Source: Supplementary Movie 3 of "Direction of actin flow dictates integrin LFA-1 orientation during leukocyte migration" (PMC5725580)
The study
The authors film human Jurkat T cells migrating on coated glass and test whether the integrin LFA-1, an adhesion receptor that binds the ligand ICAM-1, takes up a particular orientation on the cell surface in relation to actin movement.

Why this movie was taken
It is part of the measurement of actin dynamics on different substrates. Here the glass carries a mixture of ICAM-1 and anti-CD43 antibody (a non-integrin substrate), 10 µg/ml each; companion movies use each coating alone. Left: live structured illumination microscopy of actin labelled with lifeact-mNeonGreen (grey, brighter where there is more labelled actin). Right: vector map of the same cell computed by optical flow analysis. Vector length encodes speed; colour encodes direction, read from the centre of the circular key to its rim: blue is up, yellow down, red left, green right. The individual vectors are noisy. About 1.3 s per frame, 10 frames; no clock printed. Scale bar 5 µm; no velocity scale is printed in the frames.

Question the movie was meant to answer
In which direction and how fast does actin move in different parts of a T cell on this mixed substrate?

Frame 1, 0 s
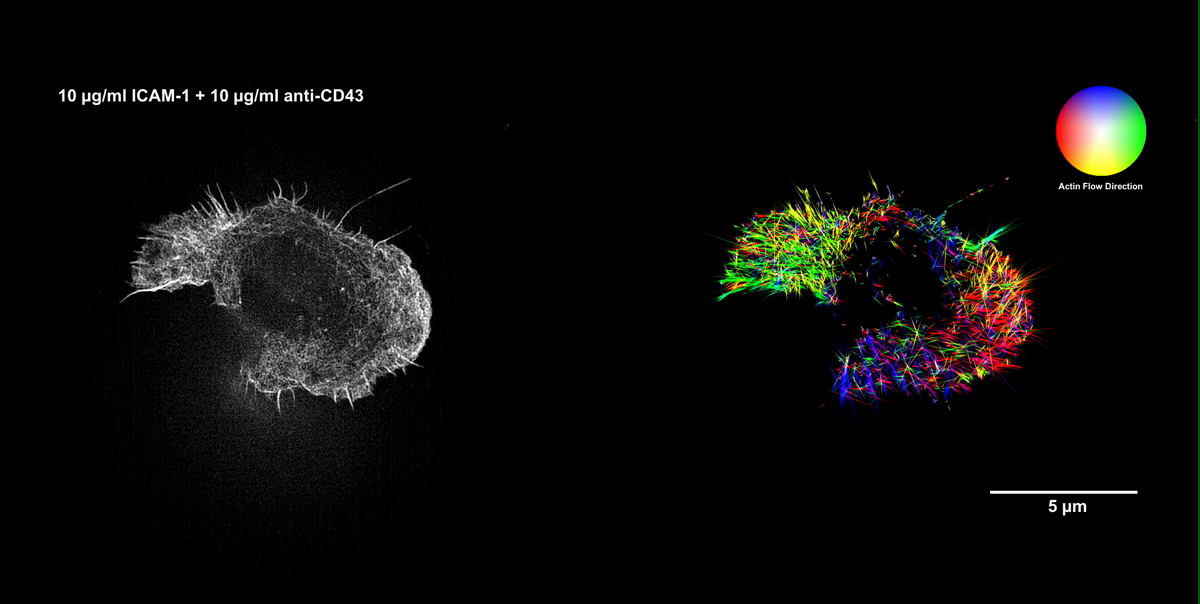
A Jurkat T cell is spread on glass that offers two kinds of hold. ICAM-1 binds LFA-1, which can couple through talin and other adaptors to actin, while anti-CD43 holds the cell through a non-integrin surface protein. In migrating T cells generally, actin assembles at the membrane of the leading edge, pushes against it, and the network slides backward as retrograde flow, helped further in by myosin II. Engaged LFA-1 acts as a clutch: it resists that flow, turns some of it into traction, and feels a pull that could orient it. Hence the need to know actin's direction and speed on each coating.

At this moment the cell, about 10 µm across, has a dense actin meshwork around its spread margin, with thin, filopodium-like spikes, and sparse actin in its centre, probably beneath the nucleus. Flow is broadly inward: vectors run from the broad curved margin toward the cell body, from the narrower lobe opposite back toward it, and from the margin between them also inward, though more mixed. Part of the remaining margin shows mixed or even outward vectors, and the centre has too few to read. One frame cannot show which end leads, or how much LFA-1 slows the flow.

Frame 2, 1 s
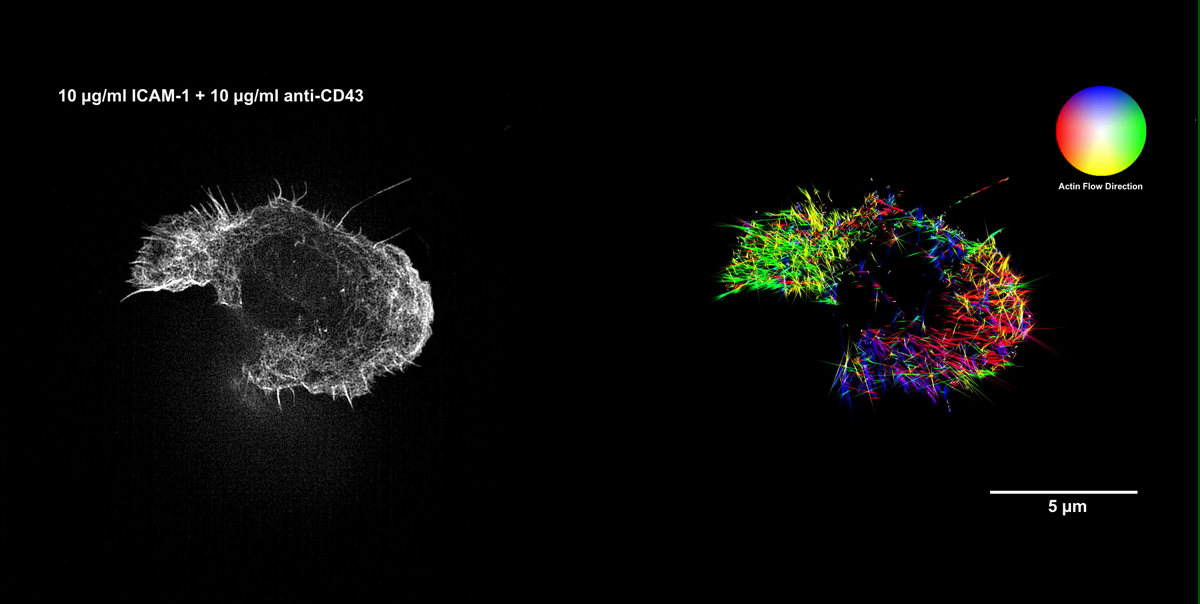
The actin network keeps converging on the cell body, and its texture can be followed from frame to frame: it slides inward at about 70 nm/s in the lobe, 60 nm/s in the neighbouring flank and 30 nm/s behind the broad margin. The vectors repeat the inward pattern at both ends, so it is unlikely to be chance noise. In the half of the flank nearest the broad margin, more vectors now agree on a path away from that margin and obliquely inward, as in one connected meshwork drawn toward a common centre.

The lifeact-labelled rim of the broad margin brightens by nearly a fifth and its edge moves out by about 0.1 µm while the network behind it slides back. Assembly there is therefore probably outpacing retrograde flow, as at a leading edge. The neighbouring flank does the reverse: its edge draws in by up to 0.1 µm, so its assembly is not keeping up with the inward slide. On the opposite flank a patch of outward vectors persists, but the meshwork itself hardly moves, so those vectors are doubtful. LFA-1's braking remains unresolved.

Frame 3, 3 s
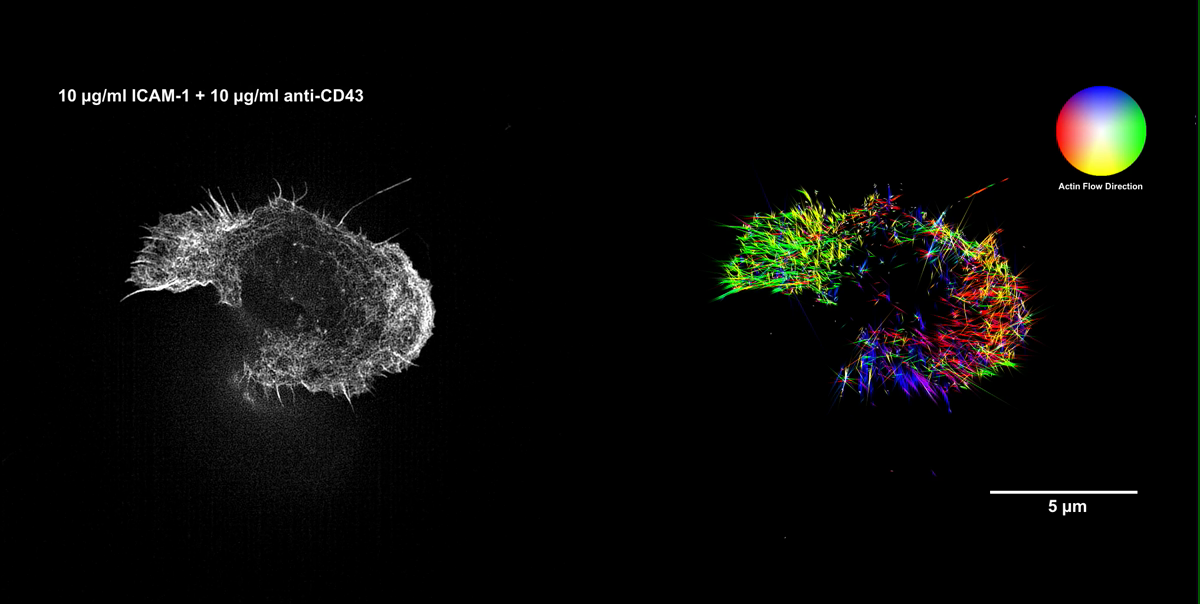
The actin network still drains toward the cell body from both ends, while the two neighbouring edges behave oppositely. The broad margin holds the roughly 0.1 µm it gained by 1 s and adds little more, at most a few hundredths of a micrometre in most places, with its lifeact-labelled rim still dense and the network behind it sliding in at about 25 nm/s. Probably assembly at the membrane now roughly balances retrograde flow.

The neighbouring flank is withdrawing. Its edge has drawn in by as much as 0.15 µm since 0 s, and its outermost network shows a more coherent inward stream, at about 65 nm/s, while the network nearer the broad margin moves obliquely away from it. That weakens the idea that the whole flank is simply carried back from the broad margin: its own edge is being pulled in too, probably by myosin, although actin alone cannot show the motor. On the opposite flank, the outward patch has broken into mixed directions.

Within the lobe, actin moves toward the body although the tip barely shifts. This fits retrograde flow or myosin-driven contraction behind a tethered edge; the frames cannot separate them.

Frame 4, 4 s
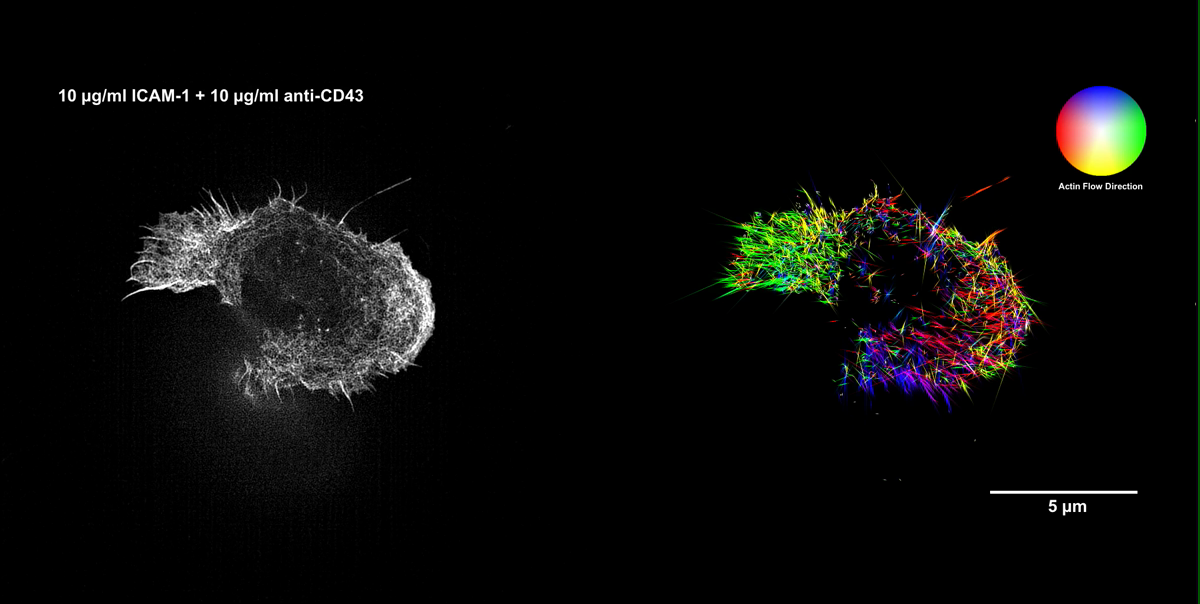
The lobe's actin network moves more uniformly toward the cell body, at about 60 nm/s. At 3 s vectors on its upper side were less aligned; now most run obliquely inward, while the tip shows no clear shift. Network sliding inward behind a nearly fixed edge needs either assembly at the tip to replace it or stretching and thinning of the meshwork. The lifeact meshwork has not thinned and is slightly brighter than at 3 s, so replacement is plausible, perhaps with myosin pulling from the body side.

The neighbouring flank keeps withdrawing: its edge moves in by nearly another 0.1 µm, and the network behind it slides inward at about 60 nm/s. The outermost actin moves inward while the actin nearer the broad margin moves obliquely away from that margin, so two streams converge on the cell body.

The broad margin still feeds inward flow. Most of its edge is stationary, but on the side toward the opposite flank a small stretch bulges out by 0.1–0.15 µm. Protrusion is therefore local rather than a steady advance of the whole margin. How much LFA-1 brakes any of this is still unresolved.

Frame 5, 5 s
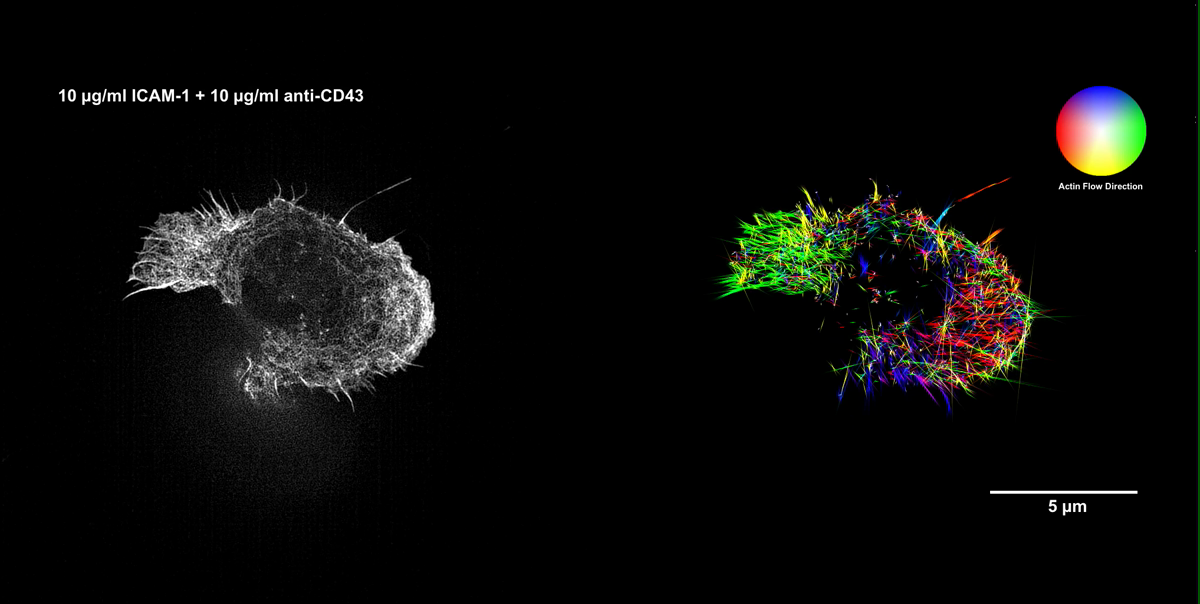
The broad margin keeps sending actin inward, though no more coherently than before: vectors behind the rim point toward the body across most of its depth, as they have since 0 s, and the network slides back at about 30 nm/s, nearer 50 nm/s toward the neighbouring flank. This is what a cohesive meshwork would do, probably pushed by assembly at the membrane and perhaps pulled by myosin from behind. Outward vectors now occupy about half of the very rim. The network just inside the rim still slides inward and the lifeact-labelled edge has not clearly advanced since 4 s, so these vectors probably reflect noise, or brightening read as motion, more than flow.

The neighbouring flank's vectors are more mixed, yet its edge draws in by another 0.05–0.13 µm and its meshwork still moves inward. The added disorder is therefore more likely in the flow estimate than in the network.

The lobe still drains toward the body with its tip nearly fixed, but more slowly, at about 35–45 nm/s against 60–70 nm/s over the first 4 s. Whether LFA-1 causes any of these regional differences cannot be read from actin alone.

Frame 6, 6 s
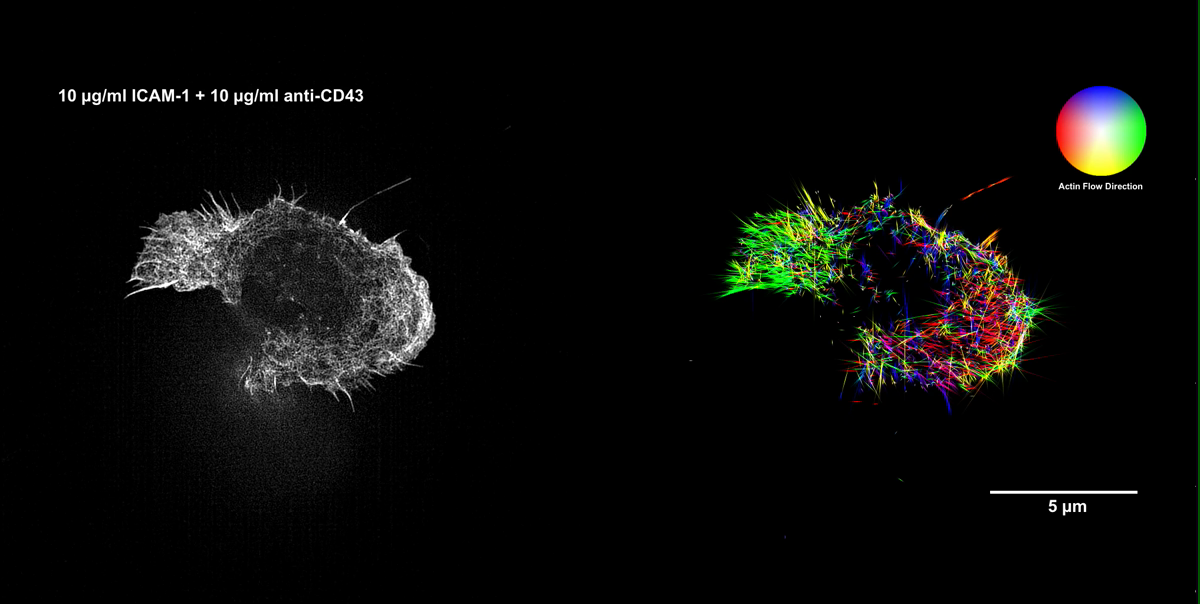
The cell's actin network still converges on the body. In the neighbouring flank more vectors now run away from the broad margin or point astray at the far end, but the flank's own inward movement has not stopped: its meshwork still slides inward at 40–50 nm/s and its edge draws in by roughly another 0.04 µm, making about 0.2–0.4 µm since 0 s. The flank is therefore still withdrawing, and the mixed vectors at its far end probably come from dimming, out-of-focus actin that optical flow reads poorly.

At the broad margin's rim, the outward vectors persist. The lifeact edge has not advanced and in places has begun to slip back, while the network just inside it slides inward at about 35 nm/s. Brightening and fading at the edge, which optical flow can mistake for movement, explain these vectors better than protrusion. Behind the rim, retrograde flow is somewhat faster than before, at about 40 nm/s.

The lobe's flow stays well aligned toward the body, best near its tip, while the tip stays nearly fixed. This continued drainage still fits replacement at the tip, with or without myosin pulling.

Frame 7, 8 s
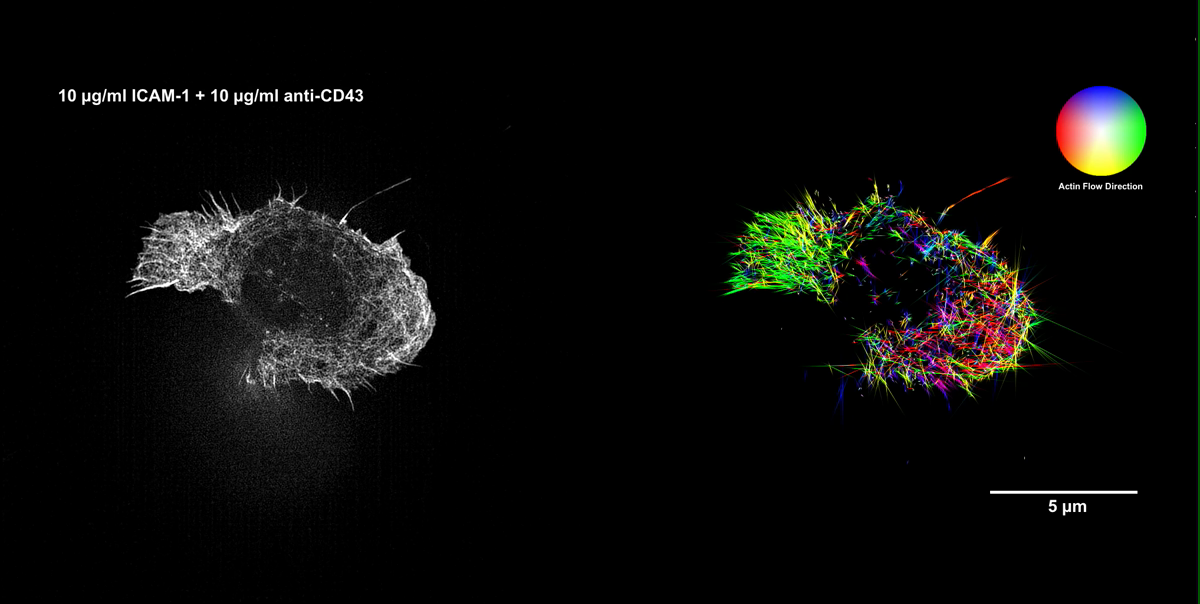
The actin network still converges on the body from both ends, and the long spike on the opposite flank has kept rootward vectors along its outer part, as it has since 3 s. The beads of brightness along that part creep rootward by no more than about 10 nm/s, much slower than the network elsewhere, and its tip does not move. The spike is therefore probably tethered, with little or no assembly at its tip. Actin is accumulating at its base, where the bundle meets the cortex. The shorter spikes beside the lobe also hold their positions.

Actin behind the broad margin flows inward at about 45 nm/s, although its vectors are less uniform. Part of its edge, on the side toward the opposite flank, slips back, so the small gains made by 5 s are being lost there. Outward vectors at the rim persist without edge advance and probably do not report flow.

The neighbouring flank's withdrawal slows near the broad margin but continues farther along, with its meshwork still moving inward although the vectors at its far end disagree.

The lobe's network keeps its oblique inward path, its vectors slightly better aligned than at 6 s.

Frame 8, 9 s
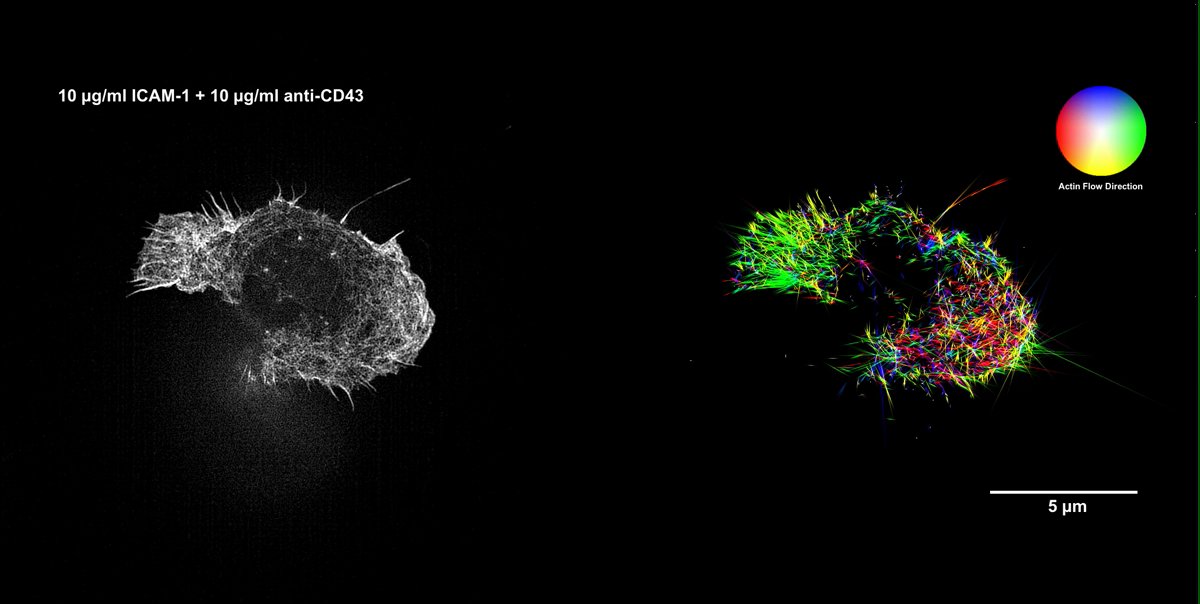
The actin network still drains inward from the lobe, the broad margin and the neighbouring flank. Behind the broad margin its vectors are mixed, continuing a gradual loss of agreement since 0 s, but the meshwork itself still slides inward at about 45 nm/s. The dense texture and fading rim probably make optical flow least certain here. The part of this edge toward the opposite flank keeps slipping back, so outward vectors at the rim do not mark protrusion there.

The neighbouring flank's meshwork moves inward at nearly 70 nm/s, while vectors at its far end remain mixed. I read this as continued withdrawal rather than two opposed flows meeting, because network and edge move the same way.

Two compact actin foci in the sparse centre become much brighter within this interval, too fast and too local for general brightening. They could be small ventral protrusions or endocytic sites.

In the lobe, the spike at its outer corner pulls back by nearly 0.2 µm and vectors at the tip are more mixed. Assembly there may no longer replace the actin leaving.

The long spike carries rootward vectors to its bright base, but its tip and beads hardly move.

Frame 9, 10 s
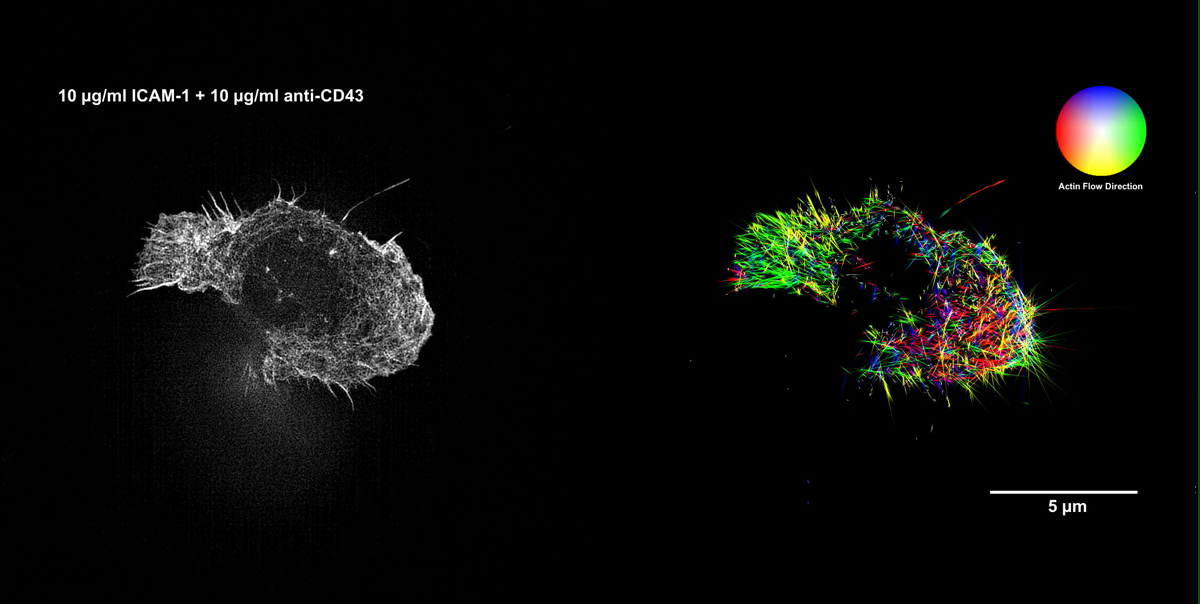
The actin network behind the broad margin keeps sliding inward at about 40 nm/s, and its vectors are neither clearly better nor worse aligned than at 9 s. The new change is at the corner next to the neighbouring flank: its lifeact-labelled edge moves out by about 0.08 µm, where outward vectors also fan. Local assembly and protrusion are therefore plausible there. The rest of the rim stays put or slips back, so outward vectors along it are better explained by brightness changes.

The neighbouring flank's far end shows mixed vectors, yet its meshwork still moves inward at 50–60 nm/s and its edge continues to withdraw. The two neighbouring edges are thus behaving oppositely within about a micrometre or two.

The lobe keeps draining along its concave edge. The spike at its outer corner has not regrown, and the lower part of the lobe tip draws in further, so withdrawal is becoming more likely than a passing fluctuation.

The long spike's bright base has shrunk back from the cortex, leaving a dimmer stretch between them, while the beads farther out move rootward more quickly, at about 30 nm/s. Its link to the cortical meshwork is probably weakening. The bright foci in the centre persist.

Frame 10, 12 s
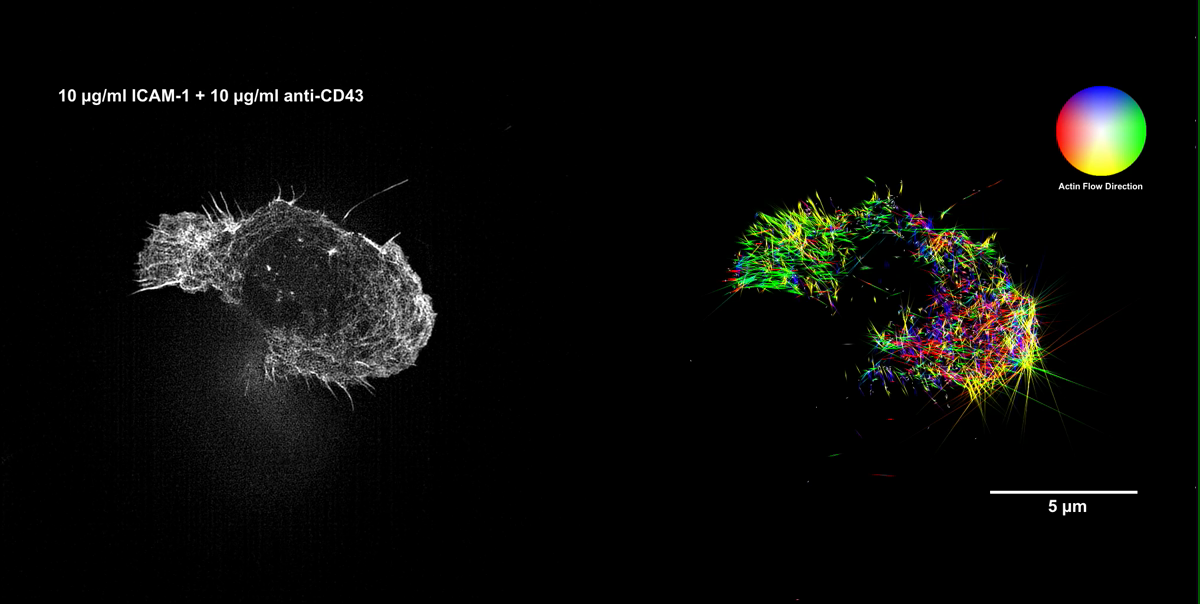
The broad margin now carries its strongest outward signal, while the network behind it still slides inward at about 40 nm/s. Long vectors fan from its rim, especially at the corner with the neighbouring flank, where the lifeact-labelled edge moves out by up to another 0.07 µm and the rim brightens by about a tenth. A brief local burst of assembly and protrusion is therefore plausible, although so small a shift fits the longest vectors poorly; brightening probably inflates them. Elsewhere along this margin the edge has fallen back to or below its starting position.

The neighbouring flank's meshwork still moves inward at 50–60 nm/s, in step with an edge that has now withdrawn by 0.3–0.45 µm since 0 s.

The lobe drains toward the body and the lower part of its tip draws in by about 0.1 µm, so assembly there is no longer replacing the actin that leaves.

On the opposite flank, a gap now separates the labelled bundle of the long spike from the cortex, and its tip slips back slightly for the first time. The bundle has probably lost its link to the cortical actin, unless it passes out of focus there. LFA-1's share of resistance cannot be read from this cell alone.

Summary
Actin assembling near a T cell's membrane is known to slide inward, where bound LFA-1 can grip it and turn the flow into traction. In this cell, actin converged on the body throughout, from the lobe, the broad margin and the neighbouring flank. What differed was whether each edge kept up. The broad margin advanced about 0.1 µm in the first second, bulged up to 0.2 µm in one place by 4–5 s, then slipped back on the side toward the opposite flank; at 10–12 s the corner beside the neighbouring flank moved out by about 0.1 µm. The neighbouring flank withdrew steadily by 0.3–0.45 µm, mostly before 6 s near the broad margin. The lobe's tip first held, then its lower part drew in by about 0.2 µm from 8 s, while its concave edge bulged about 0.25 µm outward.

The cell was therefore reshaping, with local and reversible protrusion at the broad margin and retraction at the flank and late at the lobe tip. Twelve seconds do not establish which end leads.

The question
Direction is answered for three regions: actin moves inward behind the broad margin, from the lobe toward the body, and inward across the neighbouring flank, obliquely away from the broad margin in its nearer half. Vectors in the flank become mixed after 5 s, but its meshwork and edge keep moving in, so I trust the inward direction. Outward rim vectors from 5 s mostly do not match the network just inside the rim; at the corner at 10–12 s they accompany slight protrusion. The opposite flank hardly moves, and the centre is too sparse to read.

Speed can be estimated by following the lifeact texture, taking 1.3 s per frame: the lobe about 60–70 nm/s at first and 35–50 nm/s after 4 s; the network behind the broad margin about 30 nm/s rising to 45 nm/s, and 40–65 nm/s at its corner; the neighbouring flank 50–65 nm/s; the opposite flank about 10 nm/s or less. The paper's own velocity scale is not in the frames.

The companion cells, measured the same way, are slower: about 10–40 nm/s in the lobes of the cell on ICAM-1 and about 15–20 nm/s at the margins of the cell on anti-CD43, with their middles nearly still. With one cell per coating this cannot show LFA-1's effect. In other work, Jurkat cells migrating with LFA-1 linked to actin had flow near 17 nm/s, against about 115 nm/s in cells expressing LFA-1 mutants that couple poorly to actin adaptors (PMC5062559). This cell lies between, but the conditions differ.

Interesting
1. The neighbouring flank withdraws while the broad margin beside it advances or holds, and its far end loses lifeact-labelled cortex, leaving faint spike-like remnants at 8–12 s. It is probably detaching and retracting. Sure of the withdrawal, less of the cause. Test: image membrane and contact area together (TIRF or interference reflection), with and without myosin inhibition.

2. Several compact actin foci in the sparse centre brighten sharply between 8 and 9 s and stay bright to 12 s; smaller spots are present from the start. They could be endocytic sites, small ventral protrusions or reporter clusters. Sure they appear, unsure what they are. Test: co-image clathrin, Arp2/3 or WASP and membrane, and inhibit Arp2/3.

3. The long spike gathers actin at its base at 4–9 s, then its labelled bundle separates from the cortex at 10–12 s, while its beads move rootward faster and its tip slips back slightly. Its link to the cortex may have been cut. Fairly sure of the gap, which could also be a change of focus. Test: image membrane and actin in three dimensions, and photobleach a mark on the bundle.

